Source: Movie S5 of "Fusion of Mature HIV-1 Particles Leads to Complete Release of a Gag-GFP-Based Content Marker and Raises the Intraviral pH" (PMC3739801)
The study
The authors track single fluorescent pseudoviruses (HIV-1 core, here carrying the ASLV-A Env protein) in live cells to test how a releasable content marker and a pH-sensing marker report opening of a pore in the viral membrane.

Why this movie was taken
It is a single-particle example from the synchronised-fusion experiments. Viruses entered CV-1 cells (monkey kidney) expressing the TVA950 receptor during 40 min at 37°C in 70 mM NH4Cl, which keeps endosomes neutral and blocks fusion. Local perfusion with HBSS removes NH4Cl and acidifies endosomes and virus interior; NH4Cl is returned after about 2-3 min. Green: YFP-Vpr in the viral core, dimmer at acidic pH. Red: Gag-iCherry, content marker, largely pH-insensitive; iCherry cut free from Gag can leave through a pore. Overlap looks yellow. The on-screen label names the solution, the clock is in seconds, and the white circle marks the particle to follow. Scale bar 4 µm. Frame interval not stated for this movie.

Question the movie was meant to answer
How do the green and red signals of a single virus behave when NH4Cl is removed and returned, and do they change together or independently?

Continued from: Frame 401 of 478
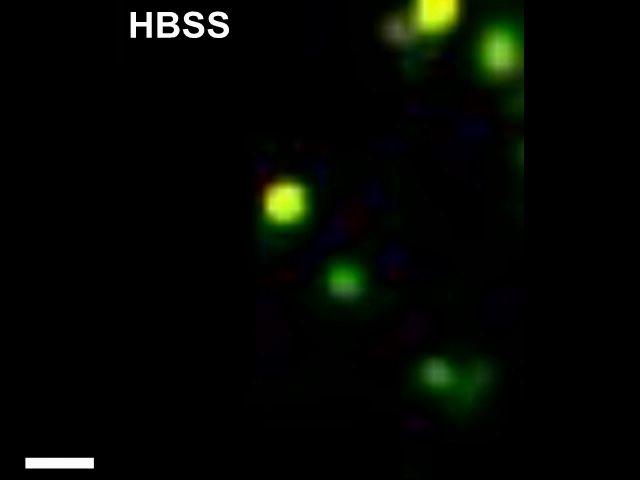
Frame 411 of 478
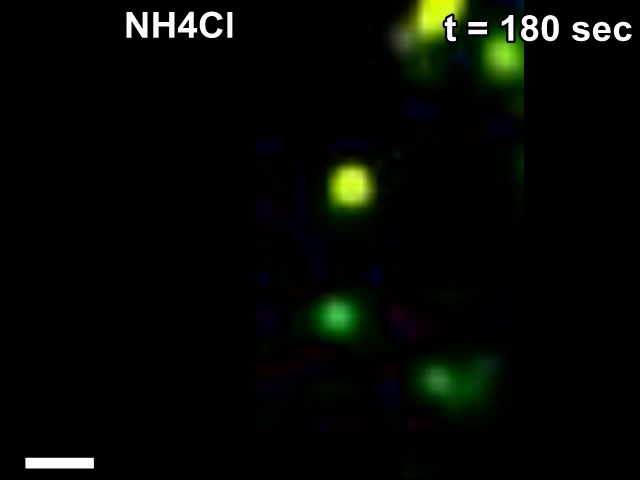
NH4Cl is now confirmed as back, as the label switches on the same recorded image that showed the shared YFP-Vpr recovery. The crowded and YFP-rich particles stay bright in YFP-Vpr, so ammonia is probably holding these compartments near neutral, with no pore needed. The tracked virus stays bright in YFP-Vpr too, but that no longer tests its pore.

iCherry remains compact in the virus at 180 s, about 60 s by the clock after the labelled pore opening. The twenty images between the two events give only about 40 s at 2 s each, so even spacing and the displayed times do not fully agree, and my speeds are uncertain too. I attributed retention mainly to a narrow pore; iCherry still uncleaved from Gag or trapped in the core could also explain it.

The virus reverses and runs about 4 µm back toward the crowd, while the nearest YFP-rich particle first moves away. YFP-Vpr briefly trails, then overlaps iCherry again, as expected from motion. Its steps are no longer than those before fusion, so a motor-driven endosome may still carry the core; a core freed from its endosome would look the same here, since no membrane is labelled.

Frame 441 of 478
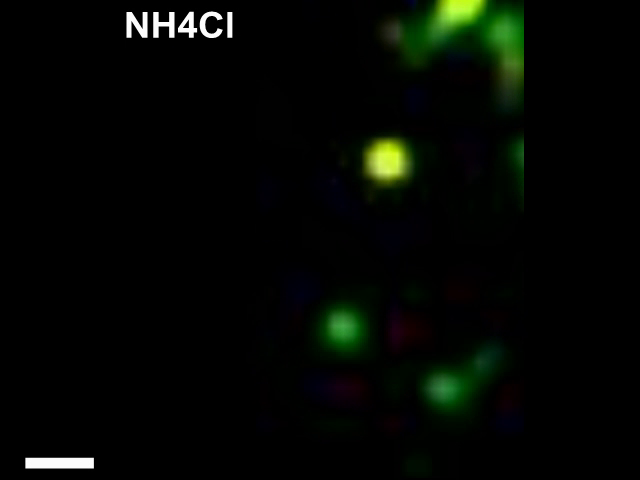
The virus keeps a near-neutral core and its content. YFP-Vpr and iCherry stay bright together in one compact spot, so iCherry still shows no loss through the pore that opened in HBSS. NH4Cl probably keeps the other compartments neutral as well, since the two nearby YFP-rich particles hold their brightness. YFP-Vpr therefore cannot show whether the virus's pore is still open, has widened or has closed.

The virus creeps toward the crowd with small hesitations, then jumps about 1.4 µm, while the nearest YFP-rich particle wavers and ends less than 1 µm away from its start. Just before the jump, iCherry leads and YFP-Vpr trails, and both then overlap, as expected from motion. Motors probably still carry the virus on its endosome, though in other work HIV-1 cores also engage motors directly, so movement alone does not prove it.

At the edge of the crowd, one particle becomes YFP-rich as an iCherry-bearing tail appears beside it. Overlapping viruses moving apart are likelier than content release.

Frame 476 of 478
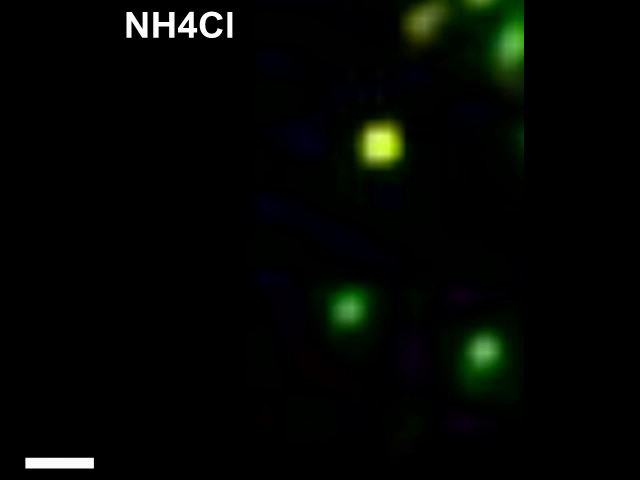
The virus still holds its content to the end of the movie, with YFP-Vpr and iCherry staying bright, compact and together. NH4Cl is still present and the YFP-rich neighbours stay bright too, so the core's YFP-Vpr cannot show whether the pore is still open. Across the whole movie the markers behaved independently: YFP-Vpr fell with acid and rebounded abruptly in HBSS while iCherry stayed. That fits a pore passing protons but no detectable bulk iCherry, because the pore is narrow or because iCherry is uncleaved or trapped; endosome rupture is still not excluded.

The virus barely moves, then steps about 0.9 µm toward the crowd. The farther YFP-rich particle instead creeps about 3 µm, jumping at the end, until it can no longer be told from its faint companion; two carriers probably met, and overlap cannot be distinguished from endosome fusion. At the crowd, the iCherry-bearing tail becomes a separate double-labelled particle, supporting my reading of overlapping viruses.

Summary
CV-1 cells carry TVA950-bound pseudoviruses in endosomes, and ASLV-A Env needs acid to fuse. At 0 s NH4Cl holds these compartments near neutral, and the tracked virus stays bright in YFP-Vpr and iCherry while its carrier shuttles, probably on microtubule motors. HBSS first appears near frame 112, roughly 45 s if images are evenly spaced. The V-ATPase then probably acidifies endosome and core: YFP-Vpr fades stepwise in this virus and its neighbours, while iCherry persists. At the labelled 120 s (frame 301), YFP-Vpr rebounds about six-fold within one recorded image, in this virus but not the nearby crowd. Env has probably opened a pore, letting the core re-neutralise against the cytosol. The signal holds until NH4Cl returns, by 180 s, when acid-dimmed neighbours recover YFP-Vpr together over two images, so acid rather than bleaching explains most of their fading. iCherry remains in the virus to the end, ending perhaps a quarter dimmer than at the start but with no drop at pore opening, so no bulk content release is visible. Interval-based times are estimates and do not fully match the displayed clock.

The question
The markers change independently. In the tracked virus, YFP-Vpr falls after NH4Cl removal (frames 116–296), rebounds at 120 s while HBSS still runs (frame 301), stays up (frame 336), and rises further when NH4Cl takes effect (frames 396–401). iCherry stays compact and bright throughout, through frame 476. The movie answers this behavioural question clearly for this one virus. The authors' companion single-virus movie (S4) shows the other outcome under the same protocol: YFP-Vpr recovers and iCherry disappears within a few images, so release would have been detectable here. The mechanism is answered only partly: the isolated rebound favours a fusion pore that passes protons but not iCherry, yet endosome leakage or rupture is not excluded. iCherry may be blocked by a narrow pore, uncleaved from Gag or trapped in the core. In related EnvA viruses pores can stay small for minutes, and unprocessed Gag-mCherry stays put even in permeabilised virions [PMC3024281]. After NH4Cl returns, YFP-Vpr no longer reports whether the pore is open.

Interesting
1. The virus, recovered to about 70% of its displayed starting YFP-Vpr, gains more when NH4Cl returns. Ammonia may raise cytosolic pH, felt through the pore; recovery may have been incomplete; or a second, unfused virus may share the spot. The rise is fairly certain, the cause is not. A cytosolic pH sensor and calibrated YFP-Vpr would separate the first two.

2. After the labelled pore opening, the virus reverses and runs about 4 µm. It may remain tethered to a motor-driven endosome by a small pore, or its core may be free: in related synchronised fusion about 13% of particles released cores that left their endosome and moved faster [PMC3349758]. The movement is clear, the carrier is not. Co-imaging an endosome membrane marker, with nocodazole or dynein inhibition, would test this.

3. YFP-rich particles with little iCherry dim in HBSS and recover in NH4Cl. They probably still sit in acidifying endosomes, so their scarce iCherry need not mean they fused with the cytosol; they may have packaged little or have damaged membranes. In the nearest one the weak iCherry signal falls and returns along with YFP-Vpr, so part of it may be YFP spilling into that channel, or focus. I am moderately sure about their location. Imaging viruses before uptake, comparing fusion-defective Env, and blocking V-ATPase with bafilomycin would help.

